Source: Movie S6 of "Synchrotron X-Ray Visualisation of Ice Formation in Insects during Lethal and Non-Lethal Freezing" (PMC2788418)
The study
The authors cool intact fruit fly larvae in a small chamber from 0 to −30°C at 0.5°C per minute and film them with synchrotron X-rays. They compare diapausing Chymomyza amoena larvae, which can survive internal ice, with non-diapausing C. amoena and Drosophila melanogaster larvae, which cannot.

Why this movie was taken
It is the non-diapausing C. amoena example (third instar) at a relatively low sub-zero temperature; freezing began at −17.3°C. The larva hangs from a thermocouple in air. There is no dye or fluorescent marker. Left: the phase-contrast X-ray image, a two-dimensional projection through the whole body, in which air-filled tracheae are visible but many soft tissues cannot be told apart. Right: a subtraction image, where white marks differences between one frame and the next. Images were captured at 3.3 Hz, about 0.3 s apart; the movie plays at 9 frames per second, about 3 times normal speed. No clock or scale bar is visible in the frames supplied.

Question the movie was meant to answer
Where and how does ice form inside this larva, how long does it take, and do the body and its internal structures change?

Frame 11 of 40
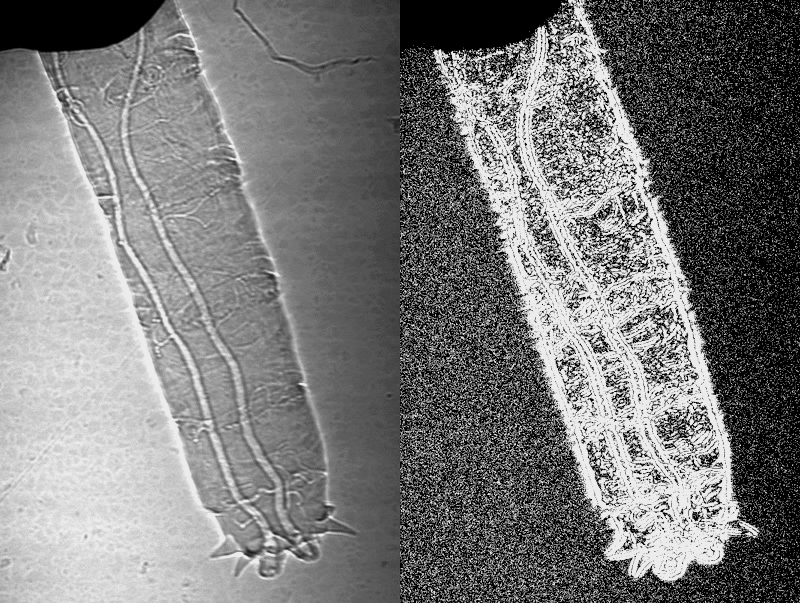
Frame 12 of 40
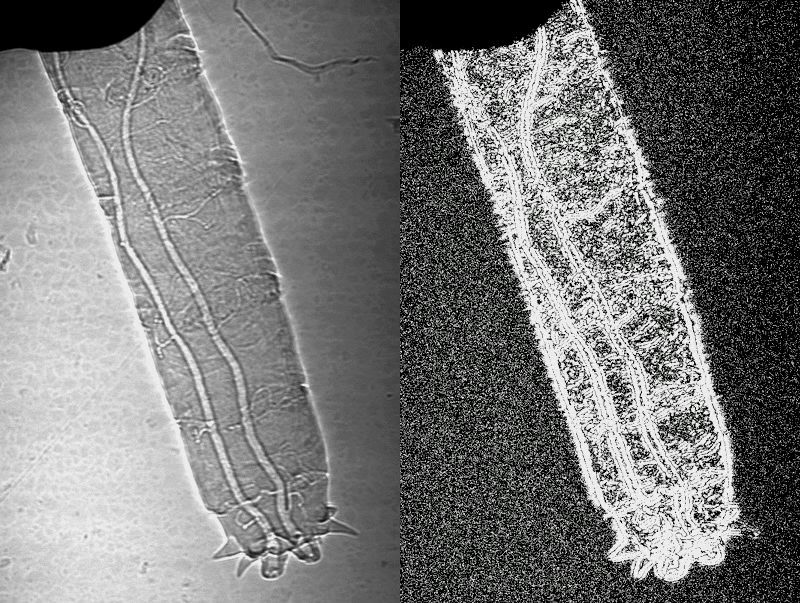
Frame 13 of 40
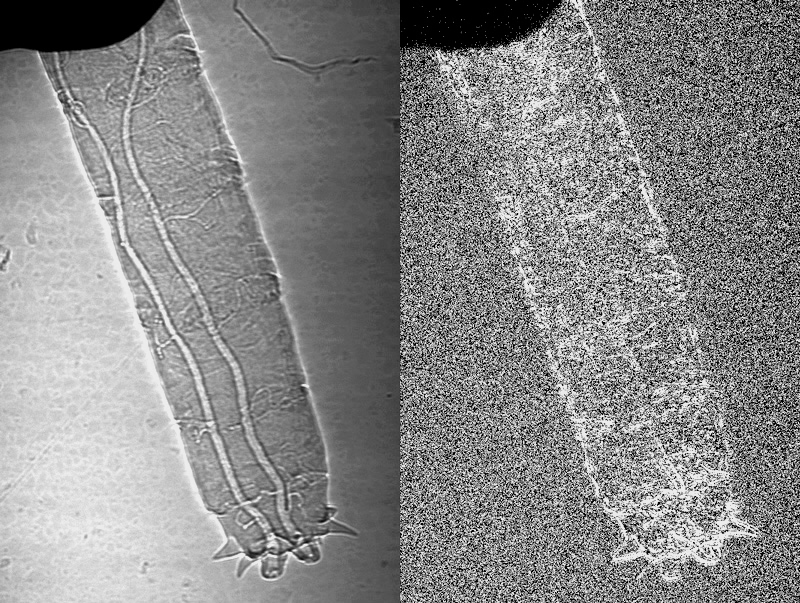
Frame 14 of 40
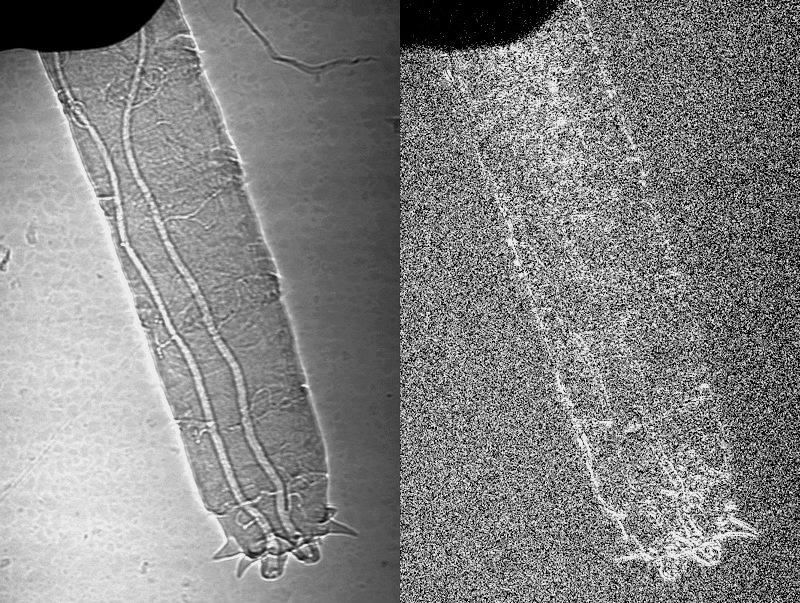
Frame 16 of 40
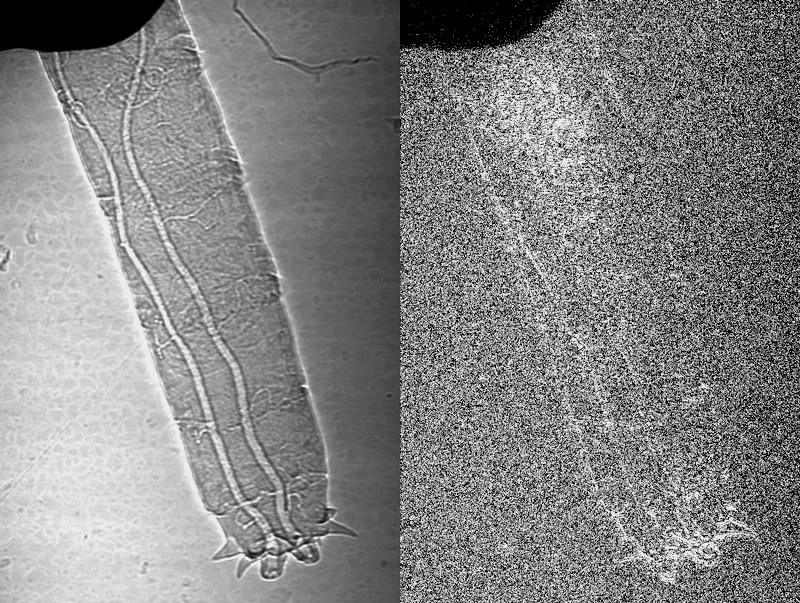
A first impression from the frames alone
Freezing shows two mechanical regimes: a two-interval jolt, then a slow travelling zone. Seen: nothing organised happens through frame 10. In frames 11 and 12 the whole body leaves doubled edges, and the effect collapses by frame 13. From frame 14 a compact speckled patch forms near the mount and drifts tailward for several seconds. Established: strongly supercooled water freezes in a fast dendritic burst that rewarms it, followed by growth limited by heat loss. Inference: the jolt is the burst and the travelling zone is later thickening or completion of ice, not the first invasion. If so, reading the moving patch as the initial ice front would mistake completion for spread.

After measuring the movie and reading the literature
Larvae freeze in a flash, then finish slowly
When this deeply chilled fly larva freezes, its whole visible body shifts and swells slightly within about half a second, and then a slower zone moves away from the cold mount for about four to five seconds, probably marking where freezing is being completed rather than where ice first arrives.

What is untested comes first. No temperature trace exists for this larva, and 3.3 Hz cannot resolve how ice spreads within the jolt. So the thermal cause is inferred.

A small body of supercooled water should freeze in two steps: ice first spreads fast and warms the liquid, then the rest freezes as quickly as heat leaves. The first reader proposed both steps here. The images support that for this one larva.

Nothing organised happens through frame 10. Between frames 10 and 12 the visible body moves about 3-6 px overall, more at its free end, while a background crack stays still. Raw differences rise sevenfold and then drop. After local motion is removed, tissue without large tracheae has still changed at 11 of 11 levels, and the body has gained about 30% of its final widening. A turn of the body could produce part of this.

From about frame 14 a patch leaves the mount at 25 px per frame, about 0.4 mm/s. Tissue ahead of it, down to about 300 px, already keeps changing and becomes quiet only once it has passed. Most widening and the final granular texture arrive with the patch. A first ice front should leave tissue ahead unchanged. Against this, change ahead is close to baseline in the tail third, the patch fades there, widening half-times stop rising beyond about 340 px, and texture strength barely rises in the jolt.

Other movies: a whole-body jolt in 4 of 4 and a zone leaving the mount in 3 of 4. In S7, mounted at mid-body, quiet spreads toward both ends. S5 is similar, with a mean jolt share of widening of about 0.27 over five levels, one of them zero. In S4, at -4.2C, the jolt lasts about 25 frames. S3 shows no clear zone. Hence 'two intervals' describes S6, not larvae in general.

The amounts are reasonable: about a fifth of the water could freeze at once from -17.3C, and simple conduction gives about 6 s against 5.4 s seen. Properties were assumed, and the nearly straight path is not what simple conduction predicts.

The paper mentions the shift, straightening, tracheal flash and outward freezing, but does not separate stages; its figures show stills and totals. A droplet on a cold plate shows the same sequence. This is ordinary physics in an insect. Its use is a caution: the moving patch alone should not be read as the site or speed of first ice.

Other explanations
(a) Zone is the first ice front; jolt is a slip or a turn at the thermocouple contact: about 11%. For: the paper suggests onset shifts come from ice at that interface; motion is largely translation and tilt; turning about the long axis could fake both widening and non-rigid residual; change ahead of the zone is weak in the tail third. Against: widening of about 30% that is kept, and activity ahead of the zone at s=200-300 in S6 and across both arms in S7. (b) Two compartments, haemolymph in the jolt and gut or cells in the zone: about 5% as sole cause, possible contributor. Against: direction follows the mount, both ways in S7. For: projection cannot separate tissues. (c) Subtraction-display artefact: about 1%; rescaling is real, but raw frames, edges and residuals give the same order. (d) Camera jump: excluded by the still background crack. (e) Recrystallisation after full freezing: about 1%; about 70% of widening is still to come.

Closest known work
Nearest: PMC12289212 (opened, passages): supercooled 20 microlitre droplet on a cold plate; recalescence complete about 40 ms after onset, then an ice front leaves the plate at order 0.1 mm/s for seconds. Same sequence and similar speed; differs in being a liquid drop with infrared temperature. PMC2788418 (opened): source; jolt and outward freezing described, stages not separated. PMC6802181 (opened, passages): X-ray of freezing grape buds; tissue movement spreads from the centre for minutes while temperature rises only briefly. Same point that freezing outlasts rewarming; no burst plus completion front in the passages read. PMC4000207 (opened, passages): nematodes darken suddenly on freezing; no second stage described there. PMC10853539 and PMC6914373 (abstract openings only): droplet stages; two freezing events in potato leaf. Left as new: image evidence of the two stages, and a mount-directed completion zone, in single insect larvae (4 of 5 movies). Searches were limited.

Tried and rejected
First registration script failed on an unsupported argument, rerun in a check. Fine-texture strength does not mark the jolt as ice: slight rise at some levels, falls at others; S7 boxes inconsistent. Axial strain after f14 is unreliable where texture is changing, so its decline is not used. S7 width at 2 of 4 levels gave impossible jumps and is discarded as failed edge tracking. Zone-speed scaling with supercooling was not tested properly: scale, species and mount differ. Temperature and high-speed tests cannot be run on these data.

